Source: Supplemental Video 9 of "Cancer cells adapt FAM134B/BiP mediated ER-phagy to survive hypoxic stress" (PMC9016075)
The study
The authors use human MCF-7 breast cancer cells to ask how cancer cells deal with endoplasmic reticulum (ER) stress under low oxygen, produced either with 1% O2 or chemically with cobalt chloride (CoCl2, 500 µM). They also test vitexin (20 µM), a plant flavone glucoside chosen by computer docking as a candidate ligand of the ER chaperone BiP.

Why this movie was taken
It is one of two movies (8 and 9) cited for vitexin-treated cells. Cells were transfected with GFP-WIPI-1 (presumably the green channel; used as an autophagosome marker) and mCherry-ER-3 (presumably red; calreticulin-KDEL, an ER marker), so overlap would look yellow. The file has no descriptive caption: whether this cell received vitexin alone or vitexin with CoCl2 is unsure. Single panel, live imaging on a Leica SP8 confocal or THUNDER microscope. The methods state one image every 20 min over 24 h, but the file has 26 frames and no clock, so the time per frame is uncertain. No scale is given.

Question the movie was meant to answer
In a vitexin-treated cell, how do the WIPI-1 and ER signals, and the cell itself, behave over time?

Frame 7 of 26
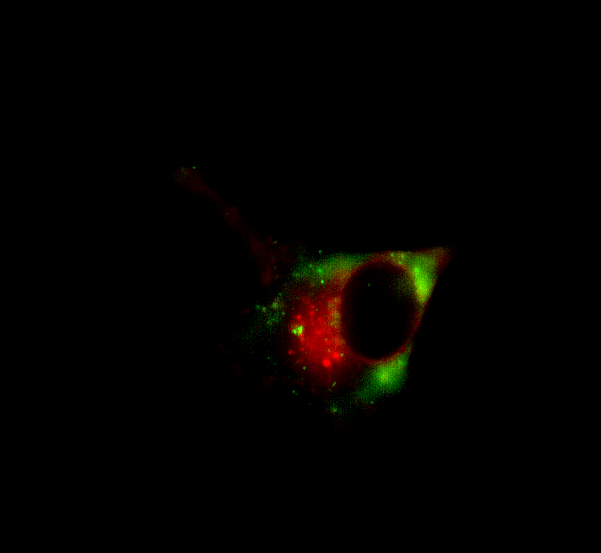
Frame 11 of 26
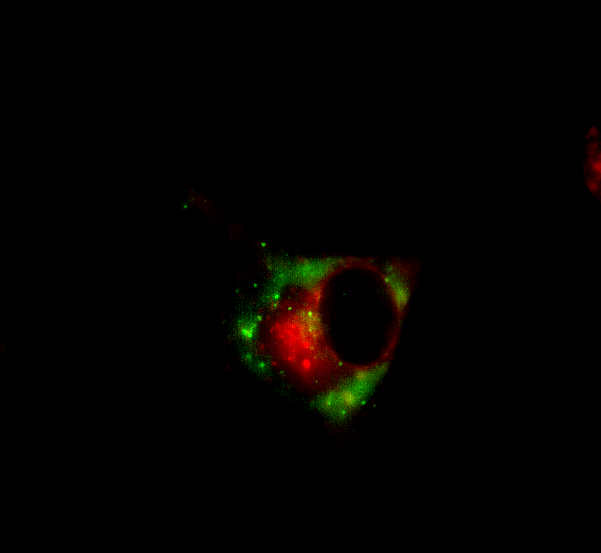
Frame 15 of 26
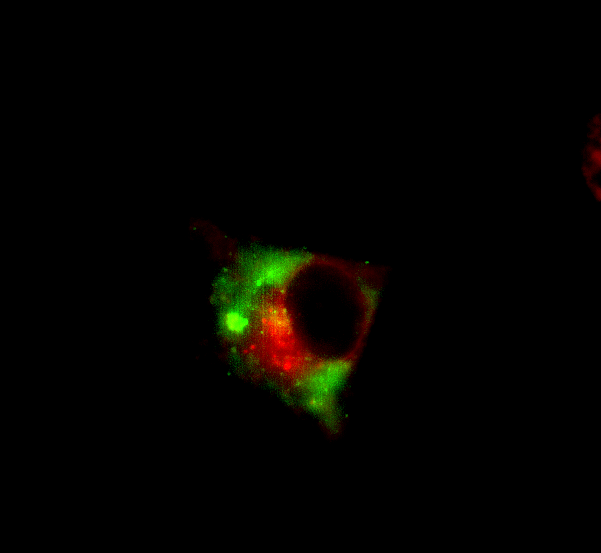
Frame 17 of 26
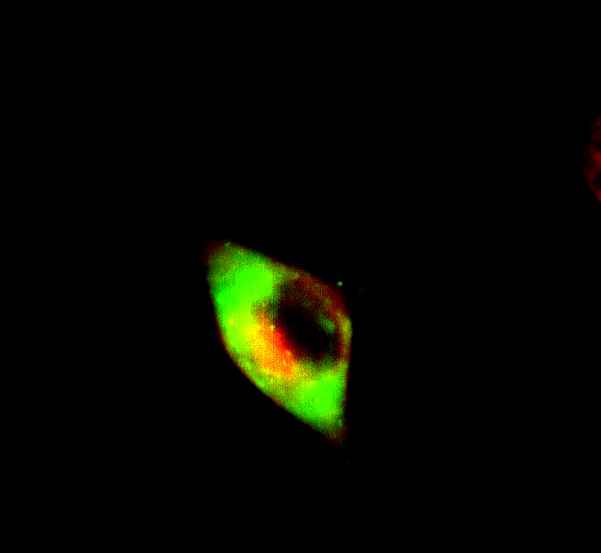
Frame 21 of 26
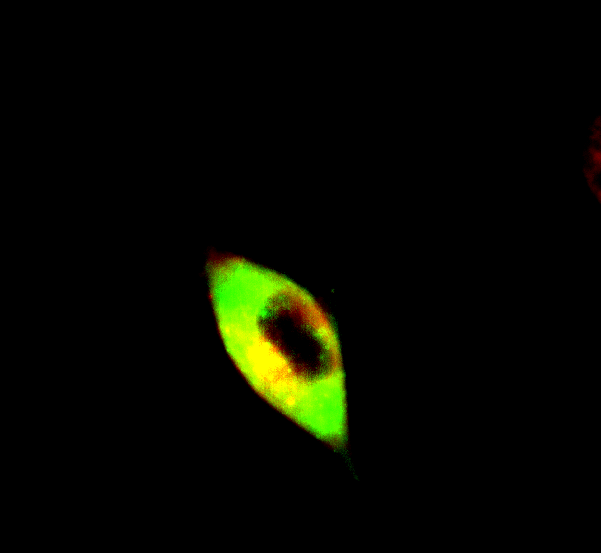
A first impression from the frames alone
One oversized, lasting WIPI-1 body with granular ER marker forms just before the cell contracts. Seen: a small cluster in frame 11 condenses to a round body in frame 12, enlarges through frame 14, turns lobed in frame 15 and softens in frames 16-17, as the cytosol brightens and the margin smooths. mCherry granules lie within it. Other puncta here last about a frame. Established: WIPI-1 binds PI3P, and autophagosome formation sites are normally small and short-lived. Inference: this may be stalled or clustered autophagic membranes, a PI3P-rich endosome holding ER material, or a reporter aggregate. Its peak comes one or two frames before contraction, which raises a possible link, but one event cannot show cause.

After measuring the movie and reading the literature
Large, lasting autophagy-marker body with ER-marker granules
In one cell from a drug-treatment movie, a small cluster of the autophagy marker WIPI-1 grows over about five frames into a large body overlapping ER-marker granules shortly before the cell rounds up, but similar-looking bodies form in a cobalt-chloride-treated cell that never suddenly rounds up.

WIPI-1 marks PI3P-rich membranes where autophagosomes begin, usually as small dots (established). What it marks here was not tested: there is no second marker, mutant, z-stack or bleaching. The following is what is seen, in one cell.

At the left margin, a loose patch of green dots in frame 10 becomes a bright cluster in frame 11 and a round body in frames 12-14. Half-maximum area rises from 143 to 572 pixels; in frame 15 it is lobed, at 497. It persists while 55-75% of small dots are not re-found in the next frame. ER marker is raised inside it, lumpy and of a different shape, though pixel correlation is only 0.21-0.72. A green blob outside the cell shows no red, so bleed-through is unlikely at unsaturated levels. The observation therefore holds, with limits: up to 98% of core pixels are clipped, and from frame 16 the body cannot be separated from the cytosol.

The tie to contraction is weaker. The cell had been pulling in its processes since the first frames; abrupt rounding at frames 15-18 is the last step. In Video 8, also cited for vitexin, the cell rounds with no clear body inside it by eye; my detector could not confirm that absence. In Video 6, a CoCl2 cell by the text, several green bodies appear while the cell narrows slowly and never suddenly rounds. Body followed by abrupt rounding is thus 1 of 1 here and 0 of 3 in the other two-colour movies. Cause is untested.

Video 6 helps with identity. Its cytosol is dim, so thickness is a poor explanation there. At one margin site red stays above its surround for about ten frames while green rises, dips, surges and fades. Yet red and green peaks are up to 11 pixels apart and the red drifts later, so one lasting granule is not proven. In Video 9 thick cytoplasm is a live rival: from frame 15 the body's colour ratio is near that of other cytosol.

I favour WIPI-1-positive autophagic membrane clustered near ER granules, about 50%, with aggregate, bulge and endolysosome as rivals.

The paper says that autophagosomes accumulate and cells die in Videos 8-9; Figs 2 and 5 show no such body, and the supplementary figures were not available. Large GFP-WIPI-1 structures were classified in rapamycin-treated cells, and WIPI-1 vesicles surround bacteria. Live growth with ER marker is what remains: a modest new case of a known kind.

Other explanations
1. Reporter aggregate or condensate that traps ER (about 20%). For: transient transfection; round and saturated; some Video 6 green bodies over the nucleus have little matching red. Against: the Video 6 margin signal falls and returns between frames, though focus change could also do that. Needs a binding-dead mutant; not run.
2. Locally thick cytoplasm or a dorsal bulge, the first stage of rounding (about 20%). For: smooth halo; red and green both rise; in frames 15-16 body green/red (222/71, 246/87) resembles the upper cytosol pool (192/51, 233/68); both brighten together. Against: in frame 12 the ratio is 184/23 against 165/69 in lower cytosol, and it grows from sharp puncta. But upper cytosol at frame 11 was already 128/24, close to the body's ratio, so the ratio test is not decisive. Needs a z-stack.
3. PI3P-rich endosome, lysosome or macropinosome holding ER material (about 10%). For: WIPI-1 binds PI3P; lumpy red could be acid-stable mCherry. Against: no dark lumen or rim seen, though clipping would hide one. Needs LAMP1 or FYVE markers.

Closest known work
Nearest: PMC3543385 (opened at passages). After rapamycin GFP-WIPI-1 forms four puncta classes, including large elongated perinuclear, lasso-like and large circular structures; 31.3% of wild-type fall in the large classes, 4.4% for R110A. Same: oversized GFP-WIPI-1 structures are an accepted kind. What is left as new: live growth over several frames with ER-lumen marker overlapping. PMC3399381 (opened at passages): large perinuclear GFP-WIPI-1 membranes and larger vesicles around S. aureus, more with PIKfyve blocked; differs by infection and bacterial cargo. PMC9016075 (source, opened): WIPI-1/ER overlap and autophagosome build-up, no such body. PMC10761139 (abstract opening only): blocked omegasome constriction in ZFYVE1 ATPase mutants; a lead for stalled sites, untested here.

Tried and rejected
Bleed-through of green into red: blobs outside cells give R 0 (Video 9 frame 4) and about 2-13 in Video 8 up to frame 15, so rejected for unsaturated signal only; clipped pixels could bleed more. Floating debris: unlikely, the body stays at the cell margin with lumpy red. Causal link to rounding: not supported, not excluded. Brightness, volume and ratio growth curves: abandoned, up to 98% of core pixels clipped. Absolute time and size: no clock or scale. Detector-based absence in Videos 5 and 8: failed, it also picks cytosol patches. Six literature searches found no matching live description; they cover only titles and abstracts in the open subset.

